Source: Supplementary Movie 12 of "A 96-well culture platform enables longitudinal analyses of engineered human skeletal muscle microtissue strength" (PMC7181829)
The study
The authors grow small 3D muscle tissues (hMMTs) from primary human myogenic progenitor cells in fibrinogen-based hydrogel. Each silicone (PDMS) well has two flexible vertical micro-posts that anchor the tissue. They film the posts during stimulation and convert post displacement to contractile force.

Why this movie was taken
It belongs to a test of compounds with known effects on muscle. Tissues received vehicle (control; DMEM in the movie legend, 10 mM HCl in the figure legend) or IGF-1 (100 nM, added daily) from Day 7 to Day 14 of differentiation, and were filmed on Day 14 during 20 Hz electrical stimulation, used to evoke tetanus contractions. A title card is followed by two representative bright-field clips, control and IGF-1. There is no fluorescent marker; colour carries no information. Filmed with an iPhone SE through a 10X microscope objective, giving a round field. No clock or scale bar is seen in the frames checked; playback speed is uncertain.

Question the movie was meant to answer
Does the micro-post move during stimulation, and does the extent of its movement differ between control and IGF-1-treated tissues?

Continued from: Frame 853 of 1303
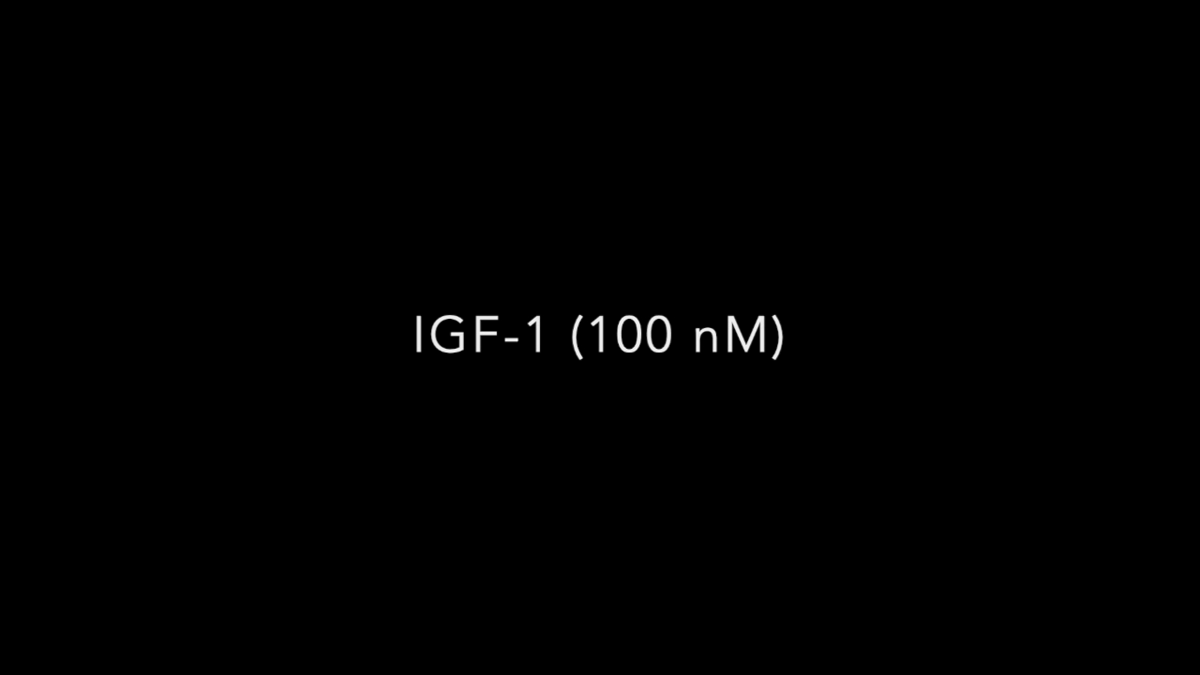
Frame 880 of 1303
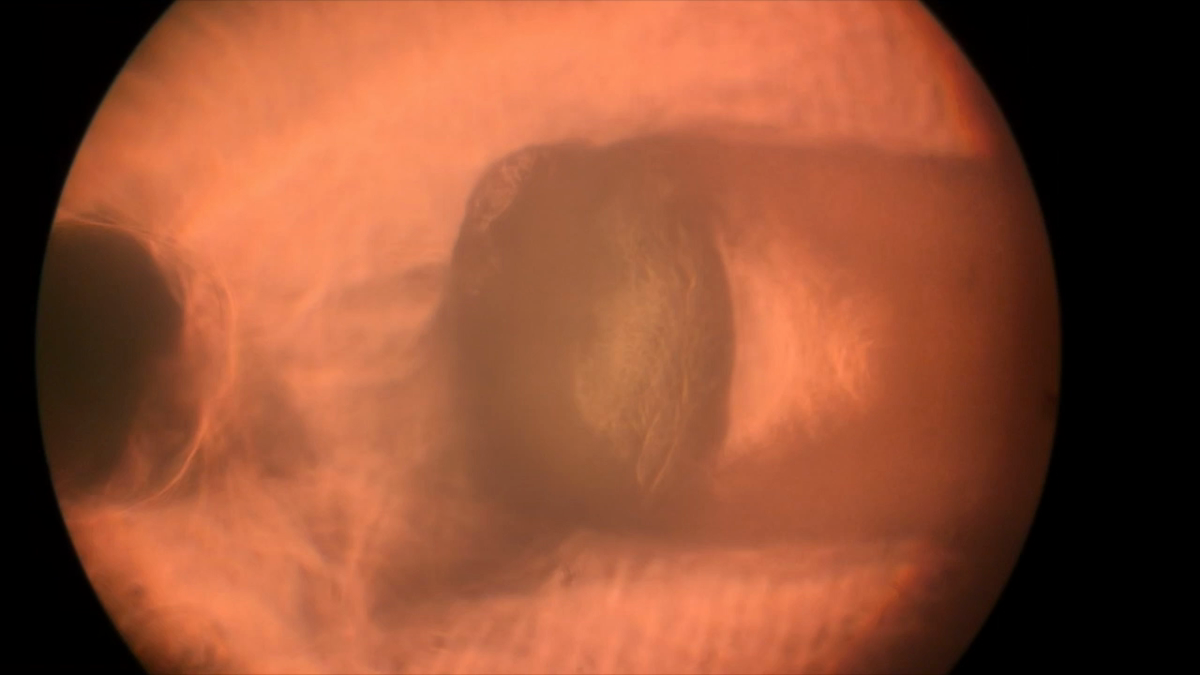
The IGF-1-treated muscle is now in view at its anchorage, where it probably wraps around the post and continues as a broad, straight-edged band toward the opposite post. A lighter gap beside the post's rough face fits a loop of tissue whose arms part around the anchor and merge further along. Such a smooth, taut-looking outline would fit cells having compacted the gel under passive tension, although a still view cannot measure that tension.

The band's breadth should not be read as hypertrophy, because myotubes are not resolved, tissue depth is unknown, and gel and non-muscle cells add to its width. Fine strands behind the post may be matrix or cells outside the main load path, or texture of the well.

With only one view, rest and contraction cannot be told apart. Active force will show if the ridged post face shifts along the band while the dark structure behind it stays put.

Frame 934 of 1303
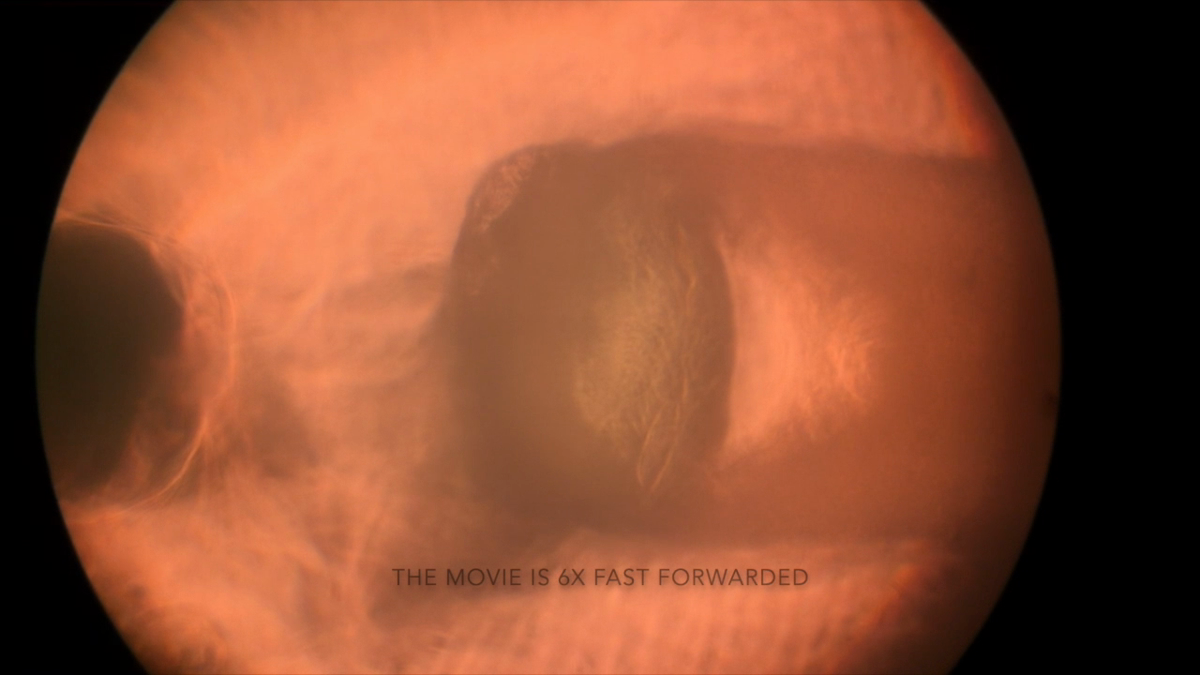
The IGF-1-treated muscle is most likely at rest, holding its post in a steady balance between passive tissue tension and the post's elastic resistance. The ridged post face, its edge and the lighter gap beside it keep their places throughout, and a pull as large as the control's should have been noticeable. A sustained tetanus could also hold the post still, but the control built and lost its tension within a similar span, so rest is the better reading until the post moves.

No spontaneous contraction large enough to bend the post appears in the sampled frames, so a week of IGF-1 has not left this tissue visibly twitching on its own. Weak or unsynchronised myotube activity could still go unseen. The stable position gives a baseline for any evoked pull. This clip carries the same 6× label as the control, so their time courses can be compared roughly.

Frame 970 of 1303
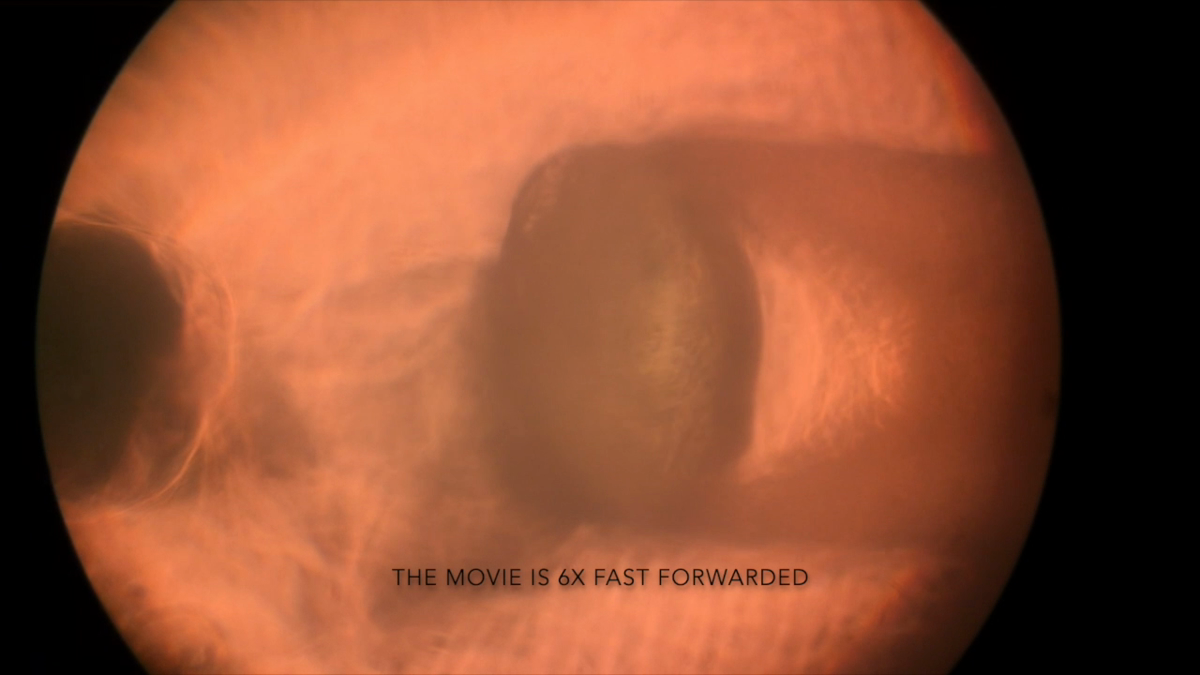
The IGF-1-treated myotubes now contract strongly and hold their tension before starting to relax. The post's leading edge leans toward the opposite anchor by about a quarter of its width, and its outer shoulder by about two-fifths; the control's post moved at most about a sixteenth of its width. Most of the movement comes at once, then a slower creep continues until the release, and the post is now more than halfway back, so the earlier view was indeed rest.

This fits a fused tetanus: calcium probably stays high between pulses, and the continuing creep could be crossbridge force still building or elastic and viscous tissue in series being stretched. The ridged face tilts out of focus and the post's parts shift by unequal amounts, as in bending. The tissue loop travels with the post, so force is transmitted without obvious slippage.

The larger pull fits more parallel myofibrils, but better calcium release or alignment could also explain it. Differences in tissue height on the post, post stiffness or between-tissue variation could contribute too.

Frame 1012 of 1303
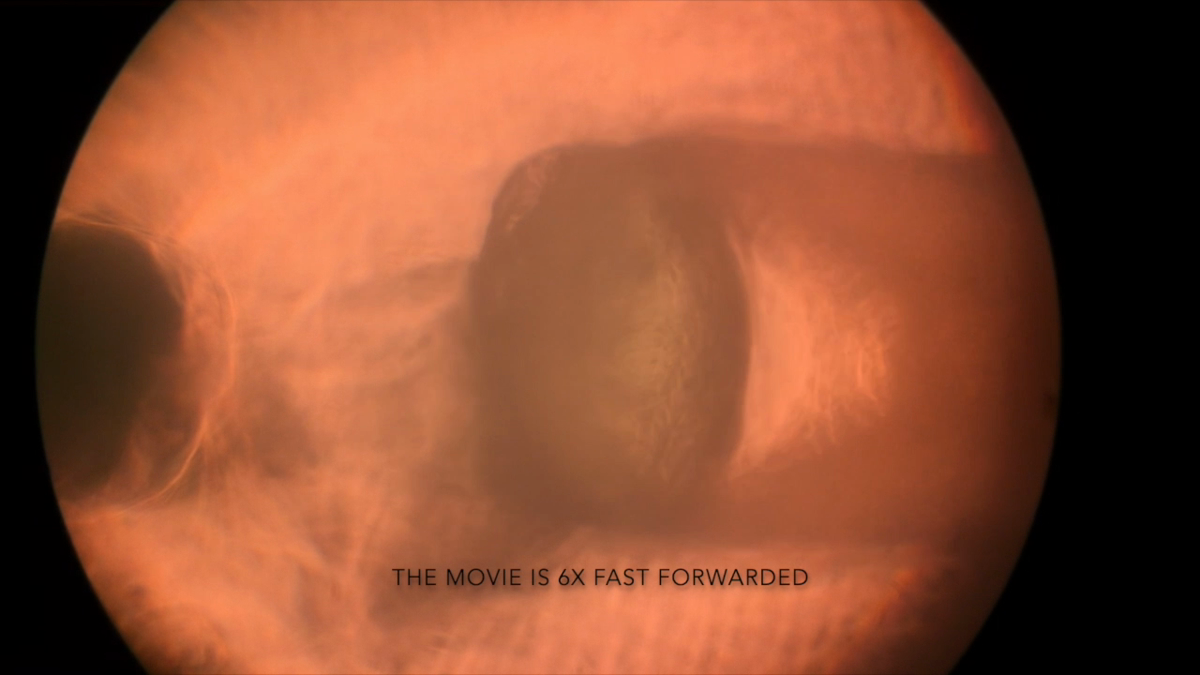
The IGF-1-treated myotubes finish relaxing, rest briefly and then start to pull again. The post's recoil is quickest at first and then slows: most of the remaining return comes early, with only a small creep before it settles. Its ridged face comes back into focus as it straightens, then blurs again as the post leans toward the opposite anchor, with the tissue loop following and the dark structure behind staying put.

The slowing recoil fits crossbridges detaching as the sarcoplasmic reticulum takes calcium back up, probably with viscous drag from gel and tissue stretching the tail. The renewed pull suggests the membrane and calcium stores have recovered enough to be excited again, presumably by another pulse train, although stimulus timing is not shown.

The post has already moved about a twentieth of its width, similar to the control's full excursion. This is probably the rising phase, so it cannot yet be compared with the first, larger contraction or taken as fatigue.

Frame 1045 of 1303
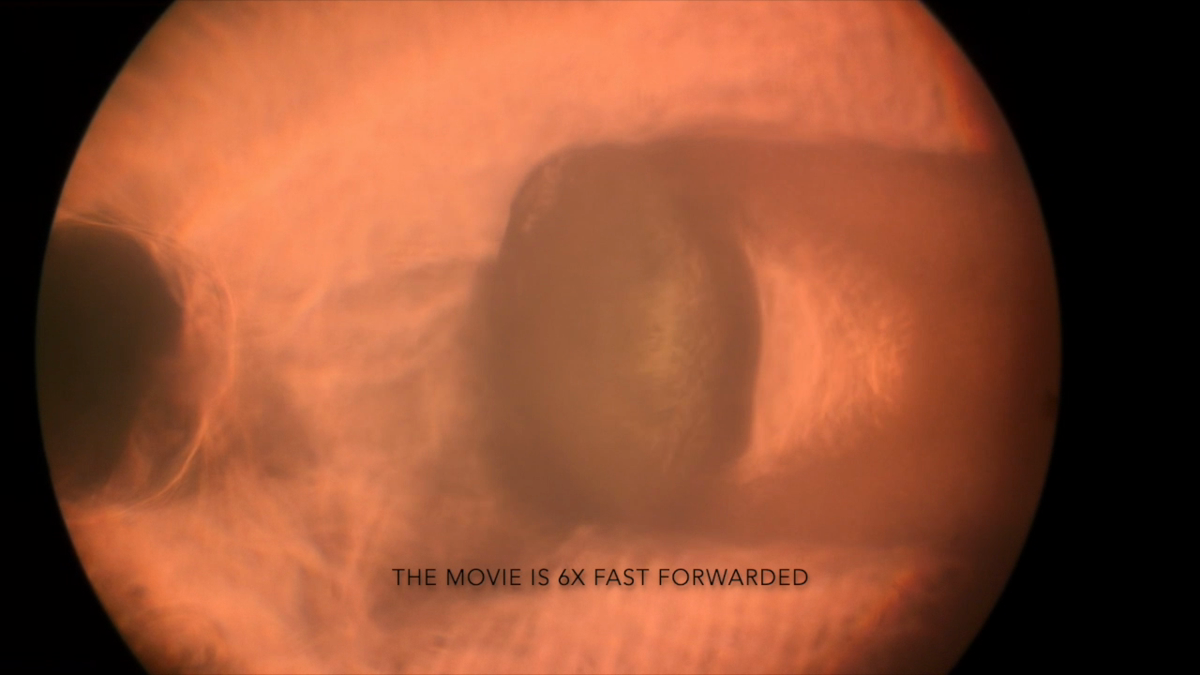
The IGF-1-treated myotubes complete a second strong contraction and are now relaxing. Most of the pull develops early, and a slowing creep continues until release, after which the post returns more than halfway to rest. At its peak the leading edge has moved about a fifth of the post's width from its resting place, so the small shift seen earlier was the rising phase of a full contraction. This peak is nonetheless about a seventh smaller than the first.

Tension does not sag while it is held, so membrane excitation and calcium release seem to keep pace with the pulses within the train; the loss appears between trains. Early fatigue is a likely reason, since the tissue loop still travels with the post and nothing suggests slippage. The rapid release probably marks the end of the train, with calcium reuptake and crossbridge detachment letting the post recoil.

The post's out-of-focus flank follows by about half as much as its outer shoulder, so this is bending or tilting and not a uniform slide. Repetition makes a large pull reliable for this tissue, but not for IGF-1 treatment generally.

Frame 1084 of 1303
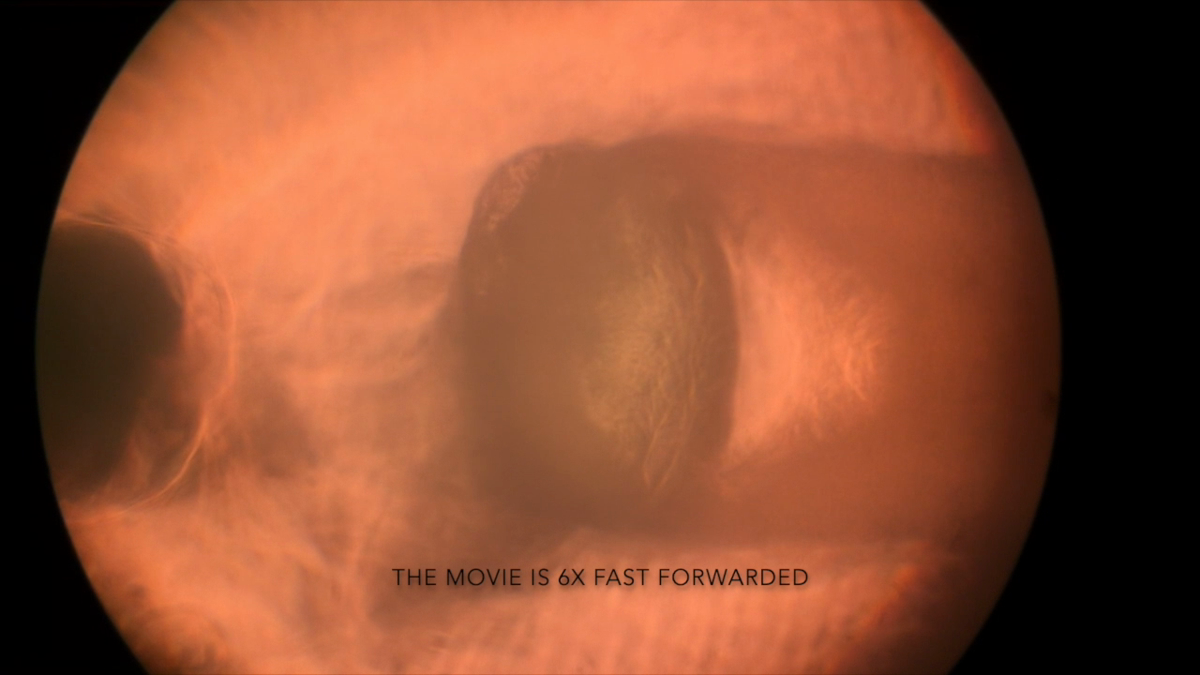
The IGF-1-treated myotubes finish relaxing from their second contraction, and the post settles close to rest with no new pull so far. It recovers about another tenth of its width. Most of that comes early, then the movement slows to a creep and is almost undetectable by the end. The ridged face sharpens as the post straightens, and the tissue loop moves back with it.

This decelerating return repeats the first relaxation. The fast part probably reflects crossbridges detaching as calcium returns to the sarcoplasmic reticulum, with the bent post re-stretching the tissue. The slow tail could be residual calcium and the last attached crossbridges, or viscous drag in the gel; displacement alone cannot separate them.

The post recovering after a second large pull argues that the excursion was active force and not lasting stretch or slippage. The quiet period gives no sign of spontaneous contraction large enough to bend the post.

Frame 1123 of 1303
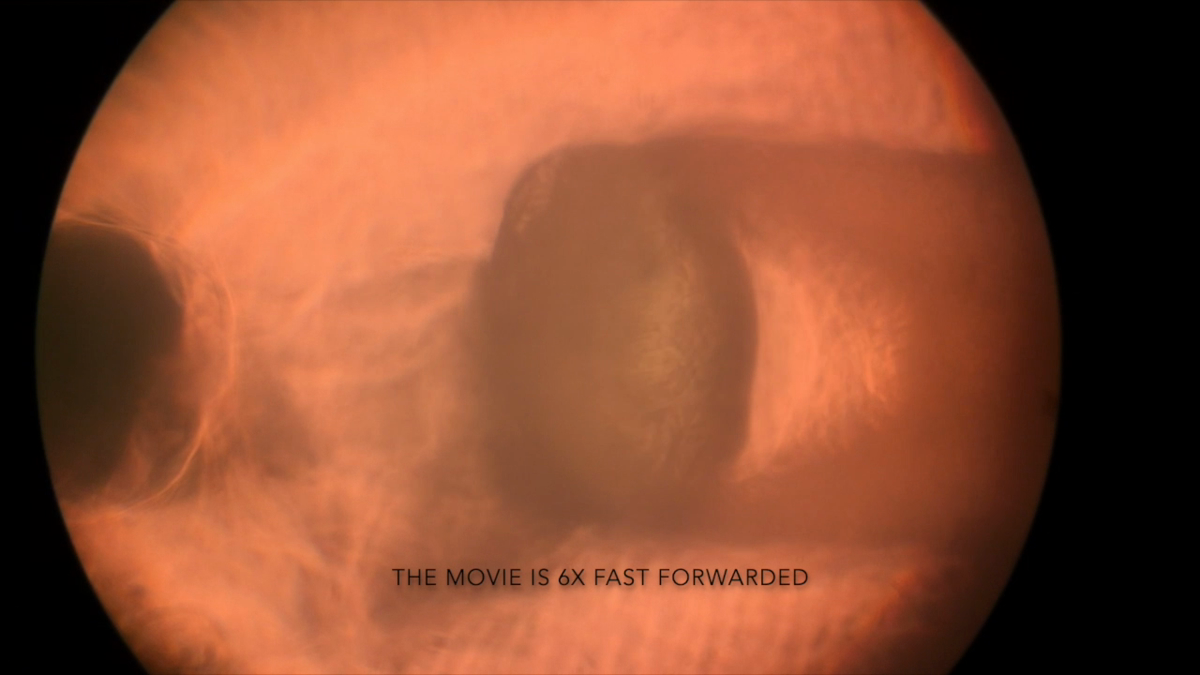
The IGF-1-treated myotubes contract a third time, hold their tension and begin to let go. The post covers about two-thirds of its excursion early, creeps further until release, and has now recoiled well over halfway. Its leading edge peaks about a fifth of the post's width from its first resting place and its outer shoulder about a third. The tissue loop travels with it, so slippage remains unlikely.

This pull is about a tenth smaller than the second and more than a fifth smaller than the first, so force is running down from train to train. Weaker calcium release, less excitable membranes or accumulating phosphate could each cause this, and the movie cannot tell them apart from a weakening stimulus. The control lost force too, so IGF-1 has not removed the run-down.

This contraction is neither purely isometric nor isotonic: the myotubes shorten as the bending post resists more. The treated myotubes probably shorten further than the control's, so their sarcomeres may work at a different point on the length-tension curve. At such tilts, force may also not scale exactly with displacement.

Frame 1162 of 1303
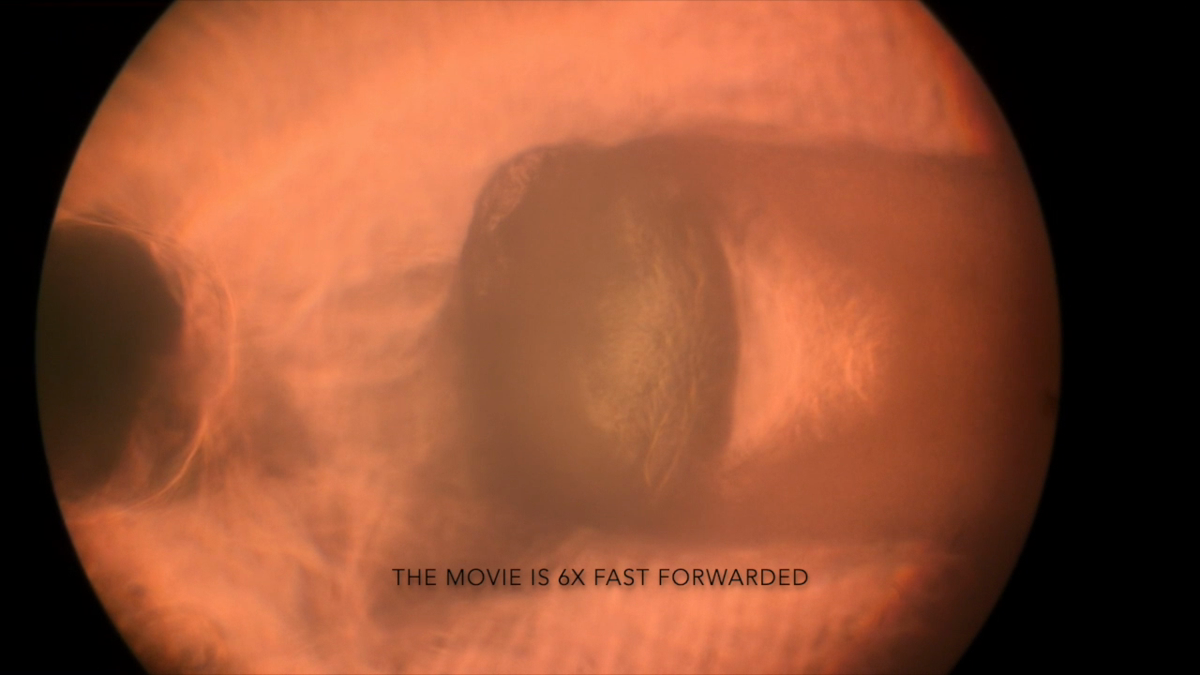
The IGF-1-treated myotubes finish relaxing from their third contraction, and the post settles without a new pull. Its leading edge recoils by about another seventeenth of the post's width and its outer shoulder by about a tenth. More than half of this comes at once, then the movement slows to a barely detectable creep that leaves the post about a sixtieth of its width inward of its first resting place. The ridged face sharpens as the post straightens, and the tissue loop follows it back.

Myotubes cannot push, so the bent post acts as their antagonist, re-stretching them as crossbridges let go. Detachment needs ATP, and so does pumping calcium back into the sarcoplasmic reticulum. In other muscles, fatigue often slows relaxation before or along with force loss. Here the peaks have fallen but relaxation is no slower than after the first two pulls, so calcium clearance and detachment seem to keep up, and a fall in excitation or calcium release is the likelier source of the lost force. The small remaining offset could be gel creep or a little residual tension.

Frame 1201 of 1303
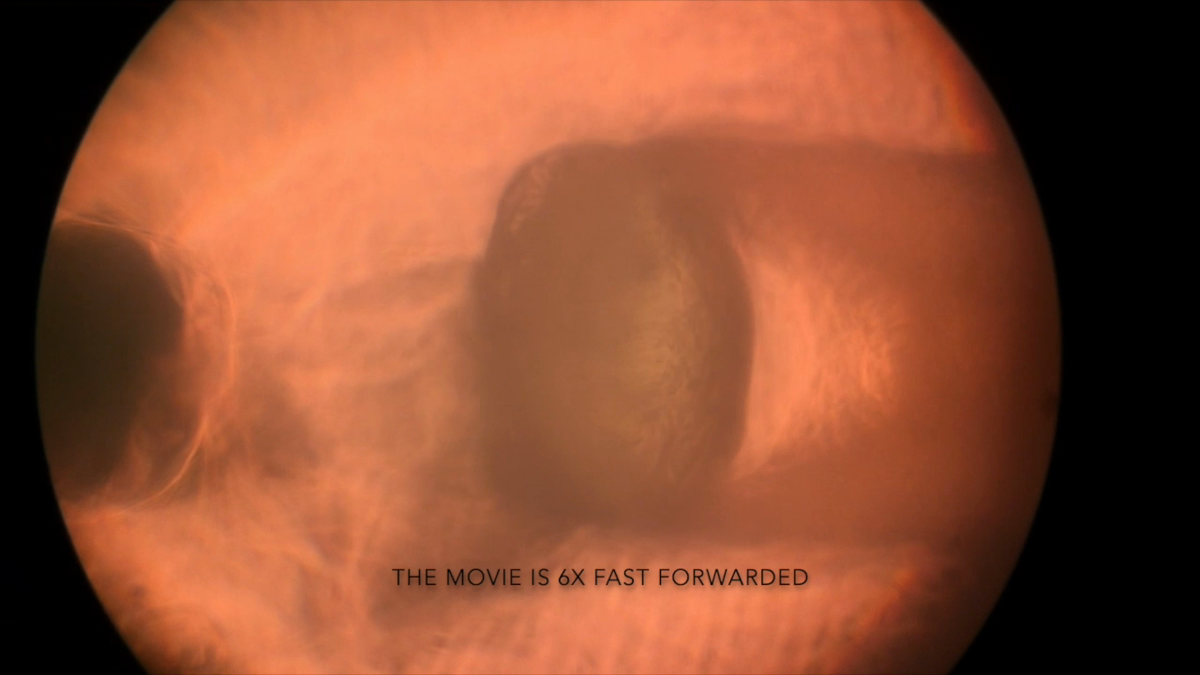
The IGF-1-treated myotubes contract a fourth time, hold their tension and are now letting go. About two-thirds of the pull develops at once and the rest as a creep that slows until release. The leading edge peaks about a fifth of the post's width from its first resting place, then recoils roughly two-thirds of the way back.

The run-down continues, with this pull about 7% smaller than the third and nearly 30% smaller than the first. Each step is smaller than the last, so the tissue may be approaching a lower steady level. In other muscles earlier activity can potentiate later contractions, but no such build-up is seen here.

The lighter gap inside the tissue loop travels with the post and lengthens slightly, because its far end moves a little further than the post face. The anchoring end therefore does not shorten while the muscle pulls, so the shortening probably occurs in myotubes further along the band, out of view. The loop would then act somewhat like a tendon, stretched a little as it passes their force to the post, though the tilt of the post could exaggerate the lengthening.

